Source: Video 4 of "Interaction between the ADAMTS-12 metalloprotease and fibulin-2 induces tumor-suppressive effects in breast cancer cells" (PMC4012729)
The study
The authors ask whether the secreted metalloprotease ADAMTS-12 and the extracellular matrix protein fibulin-2 bind each other, and what producing one or both does to the behaviour of two human breast cancer cell lines, MCF-7 and MDA-MB-231.

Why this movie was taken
It is one condition of a migration assay (Radius 24-well kit) in which cells surround a cell-free area. These are MCF-7 cells stably transfected to produce both fibulin-2 and ADAMTS-12, in a well with no matrix coating. Companion movies show empty-vector control cells, cells producing only one protein, and wells coated with matrix proteins. Single greyscale time-lapse view with no fluorescent marker; straight seams suggest stitched tiles. The paper measures covered area at 24 h for MCF-7; no clock, frame interval or scale bar is shown, so the exact span is unsure.

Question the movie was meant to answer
How, and how far, do MCF-7 cells producing both proteins move into the cell-free area on an uncoated surface?

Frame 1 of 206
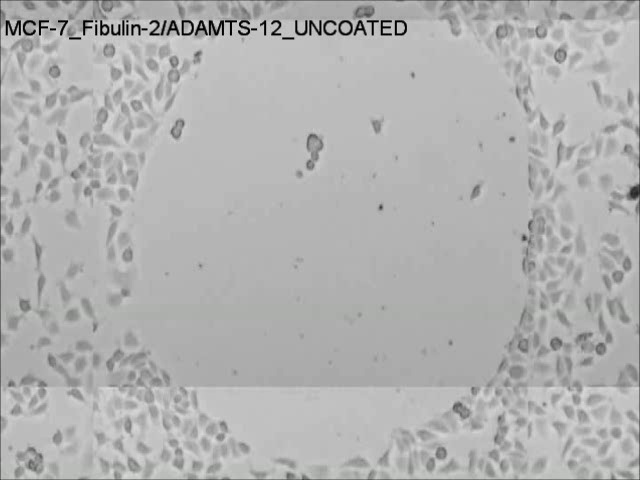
These MCF-7 cells, a breast cancer line that keeps much of its epithelial character, surround a disc they have not yet entered. MCF-7 cells typically hold together through E-cadherin junctions and move slowly as sheets, pulled by front cells that extend lamellipodia and grip the substrate through integrins. With no coating supplied, they must grip whatever adsorbs from the medium plus what they secrete. Here that should include fibulin-2, a matrix protein, and ADAMTS-12, a protease that could remodel matrix. The test is whether cells making both advance, and whether they do so as a sheet or singly; judging each protein's effect needs the companion movies.

At this starting point the front is still smooth and arc-shaped, a boundary set by the assay's cell-excluding spot rather than by migration. Many rim cells lie along the edge, with no obvious broad protrusions into the space. Cells pack closely in stretches of the rim, but behind it the layer is patchy, with gaps and some spindle-shaped single cells, so crowding probably pushes unevenly. Scattered round, dark-rimmed cells may be dividing, loosely attached or dying; a still cannot distinguish these. A few isolated cells and a small clump already sit inside the disc, probably strays that settled there, and should not be counted as migration from the rim.

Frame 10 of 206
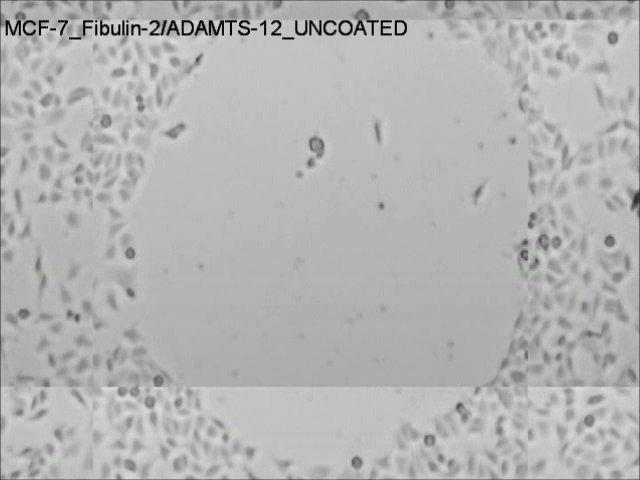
The layer is proliferating while its front has barely begun to move. Several round cells prove to be in mitosis: two behind the rim each gave way early to a pair of small cells, and one at the rim stayed round for several frames before splitting into two daughters, which then flattened. Fresh round cells appear elsewhere, probably entering division. Mitotic cells round up by loosening their adhesions and stiffening their cortex; daughters then respread. Division adds cells and can help fill gaps, so later covered area may not reflect migration alone.

The front keeps almost the same arc, with only an occasional edge cell elongating, and no sheet advance is evident. That does not seem to be because the bare surface cannot hold cells: the rounded doublet just inside the rim flattened and lengthened, and two strays remain elongated, changing shape with little net travel. The small clump stays rounded, probably poorly attached or unhealthy.

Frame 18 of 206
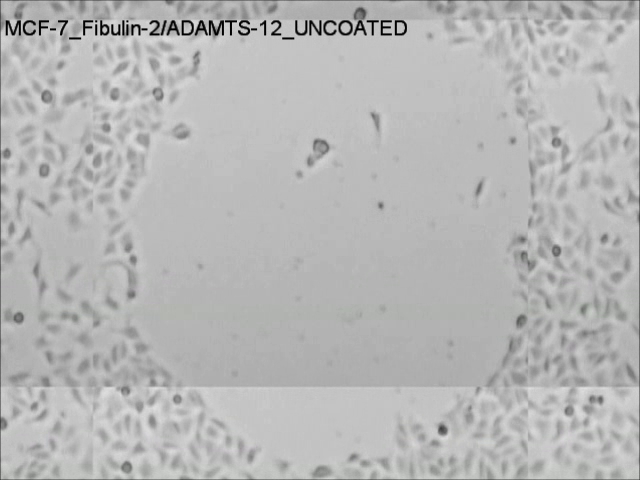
The population keeps dividing while the rim still shows no clear sheet advance. A round cell on the rim at the base of the disc split into two, and its daughters had flattened and separated along the edge by the end of the interval. Two round cells well behind the opposite stretches of rim also gave way to pairs, while a rim cell newly rounded up, probably entering mitosis. Daughters respreading sideways can fill the margin without pushing it inward.

Individual cells are more active than the front. The stray nearest the rim changed from elongated to broad, and one isolated cell now has a wide end and a thin tail, the shape of a polarised crawling cell, yet neither has travelled far. These cells can therefore grip and spread on the uncoated surface; what is missing so far is persistent, coordinated movement. Cohesion with neighbours may hold rim cells back, but lone cells also move little, so weak traction or low motility remains possible.

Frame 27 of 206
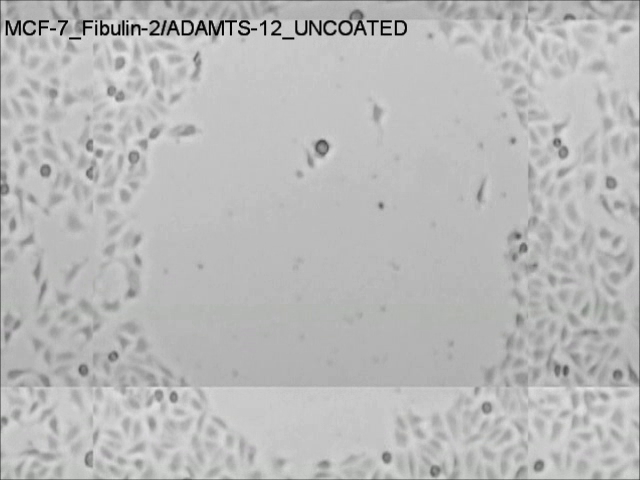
Some edge cells now appear to be turning toward the free space, the first local hint of migration, though the front as a whole has hardly advanced. Near the base of the disc, elongated cells that had lain flat along the rim give way to a toothed margin with small forward bulges, probably lamellipodia gripping the bare surface. The advance is well under a cell length, so respreading could also explain it.

Division continues alongside: a cell at the base of the disc rounded up, split after several frames and its daughters were flattening soon after, while cells deep in the layer divided on a similar schedule.

The stray nearest the rim has stretched inward, and the tailed cell has shifted slightly away from its tail. The clump now needs a different reading: its large body appears to hold two cells, a sharply outlined round one that lay partly over a paler, flatter one and now hides it. The round one may be entering mitosis or may simply have climbed onto its neighbour. The smaller cell beside them is elongated and apparently attached, so poor health is less certain.

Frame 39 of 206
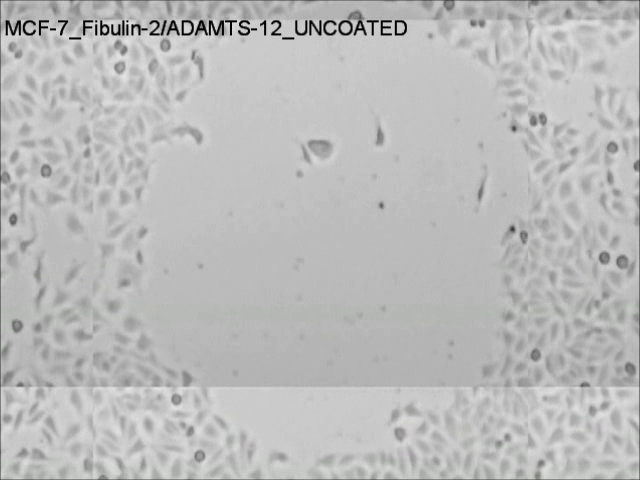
Traction now looks less likely to be what limits these cells, because isolated ones spread and crawl on the uncoated surface while the sheet only edges in. The tailed cell reversed its polarity: its body ran a body length or more toward the base along the line of its old tail, and it now trails a new tail from the opposite end. Such turning lets a cell move without going far. In the clump, the round body slid off its pale partner, the two lay side by side with a cleft between them, and both flattened into one broad outline. That fits two cells holding together better than one mitotic cell, though a division during the slide cannot be excluded. The stray nearest the rim curved and stretched until it met an edge cell newly born in a division there, so it appears to be joining the sheet.

Flattened cells at the rim beyond the dark-cell cluster moved the margin inward by roughly half a cell length, and a rim cell beside that cluster fanned toward the space. On the opposite side, cells closed a hole just behind the rim. Spreading neighbours are probably filling internal gaps before the front advances much.

Mitosis remains frequent: several cells in the layer rounded, split and began respreading within a few frames. Adhesion between neighbours may restrain the rim, but this movie alone cannot test that.

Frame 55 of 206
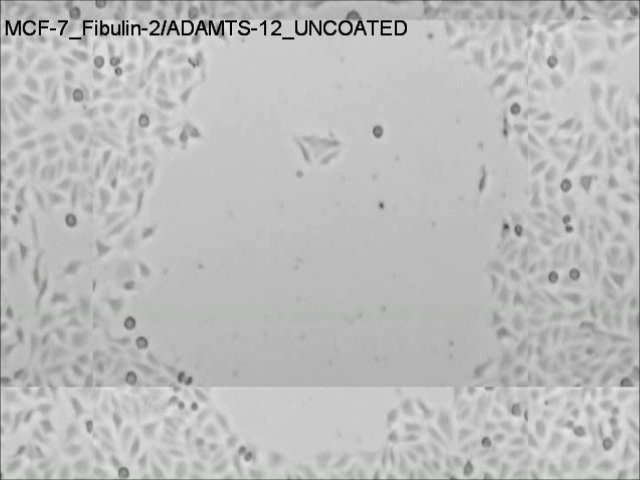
Division now reaches both the leading edge and the free space, while migration adds only a slow inward creep. The stray that met the rim, now the part jutting farthest from it, seems to have been two cells pressed together: one lost its protrusion, rounded up beside its paler partner, split and was respreading within about ten frames, leaving that stretch little farther forward. Rounding probably dismantled its traction, since cells disassemble integrin adhesions as they enter mitosis (PMC6122981). The tailed crawler also stopped and became a sharp sphere, probably entering mitosis. Several rim cells elsewhere rounded or divided too, which may repeatedly interrupt their pull.

Beyond the dark-cell cluster, the margin still gained roughly half a cell length as a continuous sheet with small points, and no cells broke away. Near the base, cells spread around a divided neighbour and largely filled its gap.

The broad outline in the clump opened into two elongated cells without rounding again, as expected if it had been two cells, closely pressed together.

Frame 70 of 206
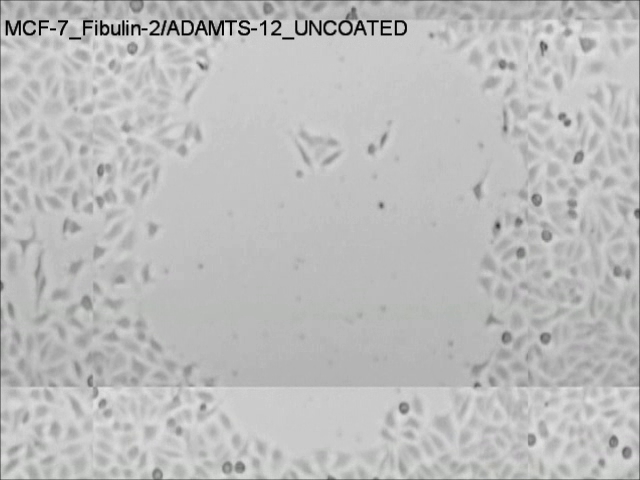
The rim beyond the dark-cell cluster is still creeping inward as a joined sheet while division continues around it. A compact, dark cell at that margin shifted inward by about half a cell length without spreading, probably carried by its attached neighbours. Spread front cells keep short points into the space, but the opposite rim has gained little.

The sharply round crawler was indeed in mitosis: it split early in the interval. One daughter then elongated while the other stayed compact, so division added a cell to the free space and daughters recover traction at different rates. Two rounded cells on the opposite rim also divided, and their daughters flattened along the edge with no clear gain. Behind the creeping margin, two neighbours divided, followed by a third, adding cells that may crowd the sheet and help push it.

A second stray, a spindle lying off the dark-cell flank, has regained a broad end and thin tail but moved only slightly. The former clump's cells stay close, touching near their tips, which fits retained cohesion.

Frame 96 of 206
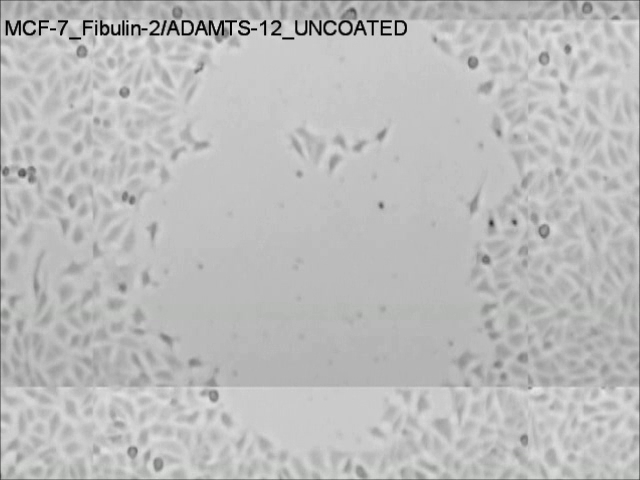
The layer is consolidating faster than it is invading: the wide gap deep behind the upper rim, on the dark-cell side, has filled with joined cells, while the front gains a fraction of a cell length. Division and respreading probably supply much of this cover. Next to the dark-cell cluster, a rim cell rounded, split and its daughters flattened into the notch within a few frames. Just past the cluster, a broad edge cell that had led the margin rounded into a sphere, held it for several frames, then gave way to a compact body beside a flattening one. It probably divided, and that stretch of front lost its leading spread edge meanwhile.

The opposite rim is no longer so idle: from the group left by the stray that joined the upper rim, one cell extended a slender process inward, and cells toward the base reach out while staying near their neighbours.

The compact dark cell still has not spread, and a second cell beside it has condensed, so both may be dying and passively carried.

Among the isolated cells, the crawler's compact daughter spread and moved toward the former clump, where cells also shifted outward, leaving a loose chain. The spindle-shaped stray off the dark-cell flank crept under a body length, wide end first.

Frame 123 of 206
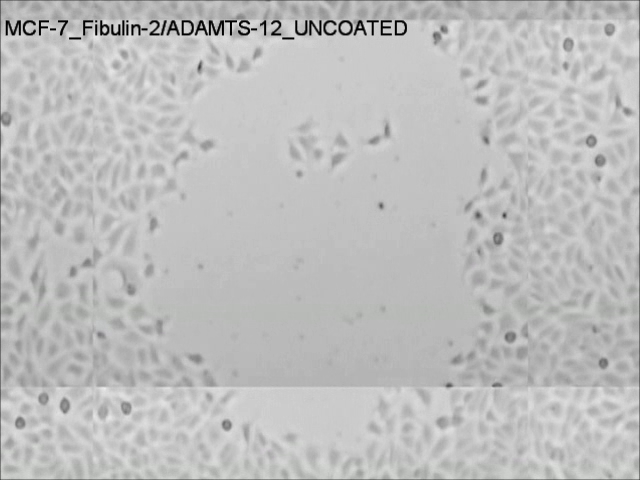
The margin is now gaining ground partly by absorbing a second stray, while mitosis repeatedly takes leading cells out of action. The spindle-shaped stray off the dark-cell flank rounded up, gave way to a close pair and respread against the edge as neighbours filled the bay behind it. That stretch now looks farther forward, but a pre-existing cell and division supplied part of the gain.

Toward the base on the same side, a broad, protruding edge cell rounded, stayed spherical for several frames, then split; a second broad cell nearby did the same more slowly. Their daughters are only starting to flatten, so traction there is probably still recovering. The upper rim has moved inward by up to about a cell length on both sides, with edge divisions contributing, whereas the flank opposite the compact dark cells gained about half a cell length.

Those two dark cells have shifted inward without spreading, supporting passive carriage by the sheet. In the former clump, a broad cell divided and its daughters respread beside their neighbours, so the island grows without dispersing.

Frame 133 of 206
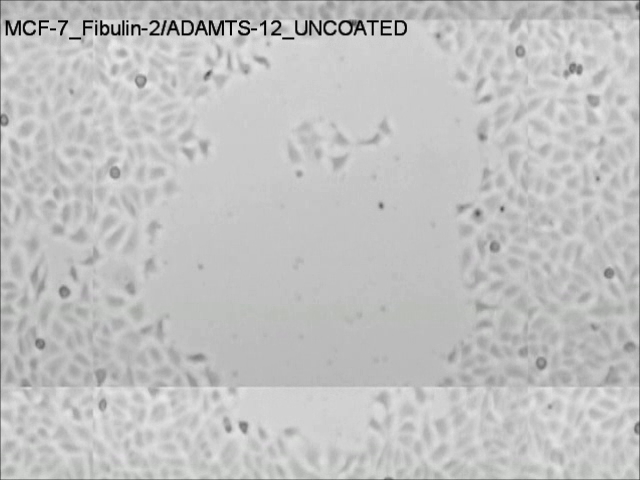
Divisions finish throughout the layer while the front only keeps up its slow creep. Just behind the compact dark cells, a round cell split early and its daughters were flattening within about four frames; another cell then rounded close by. Deeper on that flank, two neighbouring mitotic cells became four at nearly the same time and soon blended back into the layer. Such synchrony may mean sister cells still in step, but could be chance. Daughters at the base rim remain compact, so respreading varies from cell to cell.

On the upper rim opposite, the leading cell of the group left by the first stray drew in its long shape, became compact, then fanned out again without passing its earlier position. Protrusion there is not yet persistent travel. Near the dark cells, an edge cell points a short process inward.

In the free space, the crawler's daughters now touch the former clump through a slender bridge. The loose chain has become a connected island, more consistent with cohesion than dispersal, though the contact could be transient.

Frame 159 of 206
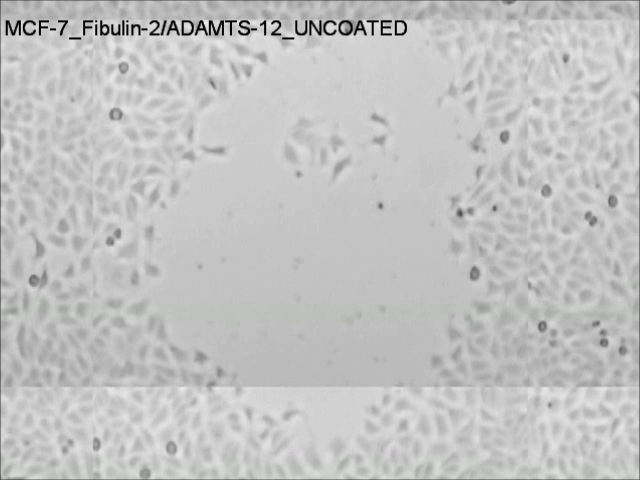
The most mobile cell on the rim comes from a stray, while the sheet itself still creeps in as a joined layer. On the upper rim opposite the dark cells, the leading cell of the group left by the first stray stretched into the space and gained about a body length, tethered to its neighbours only by a thin tail, while a cell behind it rounded and divided. That is more persistent than the earlier protrusions there, but not a clear break in the original sheet. In the free space, the crawler's daughters lost their bridge to the island, so the contact I took as cohesive was transient.

The dark cell at the margin now looks like a dark body on or inside a living one. A pale, broad cell around it rounded up with the dark body still in place, stayed spherical for several frames, then split. Most of the dark material went to one daughter. This fits a mitotic cell carrying a dying neighbour or its debris, though an unlabelled view cannot separate attachment from engulfment. The smaller dark body beside it did not change.

Cells on the lower dark-cell flank moved inward by a cell length or slightly more. Edge cells near the base rounded, and one visibly split, while an edge cell below the dark cells has now rounded, probably for mitosis. Division therefore still both supplies the front and interrupts its traction.

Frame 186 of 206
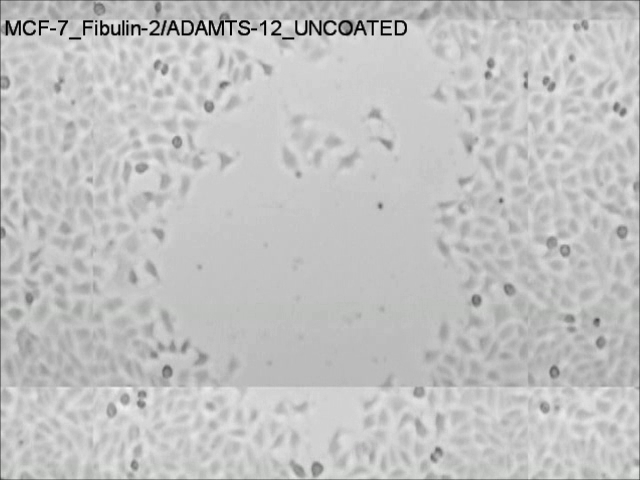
The front keeps creeping inward in local stretches while mitosis supplies much of the new edge. Near the base, on the flank opposite the dark cells, two neighbouring round cells gave way within about five frames to four compact daughters, now sprouting points as they regain traction. The base pocket narrowed as cells reached in from both sides, probably combining crawling with pressure from added cells.

Beside the dark cells, the paler of the two daughters flattened early, while the darker one slowly lost its contrast and is now a pale ring with a crescent along one side, as elongated edge cells point inward around it. A swallowed body being broken down in a vacuole would look like this, and MCF-7 cells can engulf neighbours while adherent (PMC5505699), but engulfment here is my guess. The small dark body is unchanged. The round edge cell below them lost its roundness, and another nearby has since rounded.

The tethered edge cell fanned into a broad front with a tapering rear, a polarised shape, but gained less than a body length, and its neighbours have not followed in force. Behind it a hole persists, so local spreading does not always close gaps. The island stays together, and the crawler's daughters reach thin processes toward each other without much travel.

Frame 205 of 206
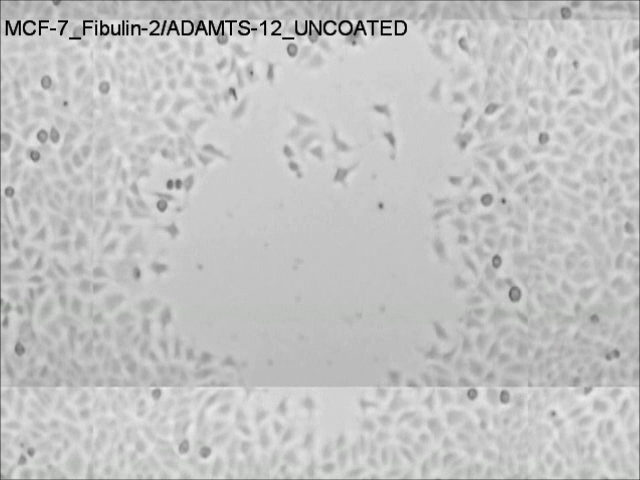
The rim ends this interval as it has behaved throughout: a mostly cohesive, slowly creeping sheet in which division supplies many cells without rapid closure. At least four cells around the hole behind the tethered cell rounded and split in quick succession; their clustering may reflect cell-cycle synchrony or space to spread, but could be chance. The hole is smaller but not clearly sealed.

The tethered cell narrowed and drew back toward its neighbours, so the polarised shape I noted did not become sustained escape. At the base, the compact daughters and neighbouring mitotic cells flattened into the margin, while further divisions helped fill the tip of the pocket.

An island cell also divided; one neighbour reached outward, yet the group remains local. Much of the disc is still open near the end, so these MCF-7 cells migrate only modestly here. Whether fibulin-2 and ADAMTS-12 restrain them requires the companion movies.

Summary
These MCF-7 cells close the space slowly, as a mostly joined sheet, by combining crawling, spreading and division. The movie has no clock, and every third frame repeats the one before, so times are frame numbers only. Open area falls almost evenly, to about 94% of its start by frame 27, 79% by 96, 65% by 159 and 55 to 60% by 205. To about frame 27 this was less than a cell length of rim movement; edge cells then extended short points inward. By the end the dark-cell flank had moved about five to six cell lengths and the middle of the opposite flank about half as far. That opposite flank nearly stalled between frames 39 and 96, then moved again as the gaps behind it filled.

Division supplied cells to the edge, but mitotic leaders rounded up and temporarily gave up their spread fronts (frames 39 to 55, 96 to 123). Two strays joined the rim, one around frames 33 to 39 and one by 123. The tethered cell on the opposite upper rim, stretched out at frame 159 and drawn back by 205, traces to the group left by the first stray.

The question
The movie answers the question partly. It shows clearly that MCF-7 cells producing both proteins enter the uncoated space mainly as a slow, uneven sheet, with no lasting single-cell escape from the rim; frames 1, 70, 133 and 205 show this best. The base pocket narrows strongly, but the space is not closed: 40 to 45% of the visible area has been covered.

Division and strays add to covered area, so the advance is not migration alone. Without a clock or scale, neither speed nor the 24 h value can be read. In the companion uncoated wells, measured the same way at the same frame number, about 45 to 49% stays open for control cells, 50% with fibulin-2 alone and 63% with ADAMTS-12 alone, against about 55% here. These are single wells, the control well starts with many more strays inside, debris lies in the ADAMTS-12 well, and equal frame numbers need not mean equal times. The double producers therefore cover somewhat less than control here, but this cannot show that the two proteins together cause it.

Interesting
1. Mitosis repeatedly removes leading cells' traction, then adds two cells to the edge (frames 39 to 55, 96 to 123). The rounding and splitting are clear; the net effect on closure is unknown. Compare tracked fronts with and without a cell-cycle block, imaging adhesions.

2. The flank with the sparser layer behind it advances least. About 17% of that layer was bare at frame 1 and 4% at 70, against 6% and none on the dark-cell side, and the flank's later advance followed the filling of its gaps. Crowding may help push the sheet, or cohesion may let cells pull together. The asymmetry is clear, its cause a guess: plating or substrate could differ. Seed controlled densities and measure traction forces.

3. Free-space cells form an island that grows by division yet stays local, with contacts forming and breaking (frames 70, 133, 205). They spread and crawl, and one reversed direction between frames 27 and 39, so lack of attachment alone is unlikely to explain this. Weak directional persistence or neighbour adhesion could; I am moderately confident of the pattern, not the cause. Track sparse cells from all transfectants, with and without E-cadherin blockade.

4. A cell at the dark-cell margin divided with a dark body on or in it (frames 145 to 157), and that body faded into a pale ring by 186. Engulfment, known in adherent MCF-7 cells (PMC5505699), would fit, but an attached body losing contrast could look similar. Label membranes and lysosomes to test it.

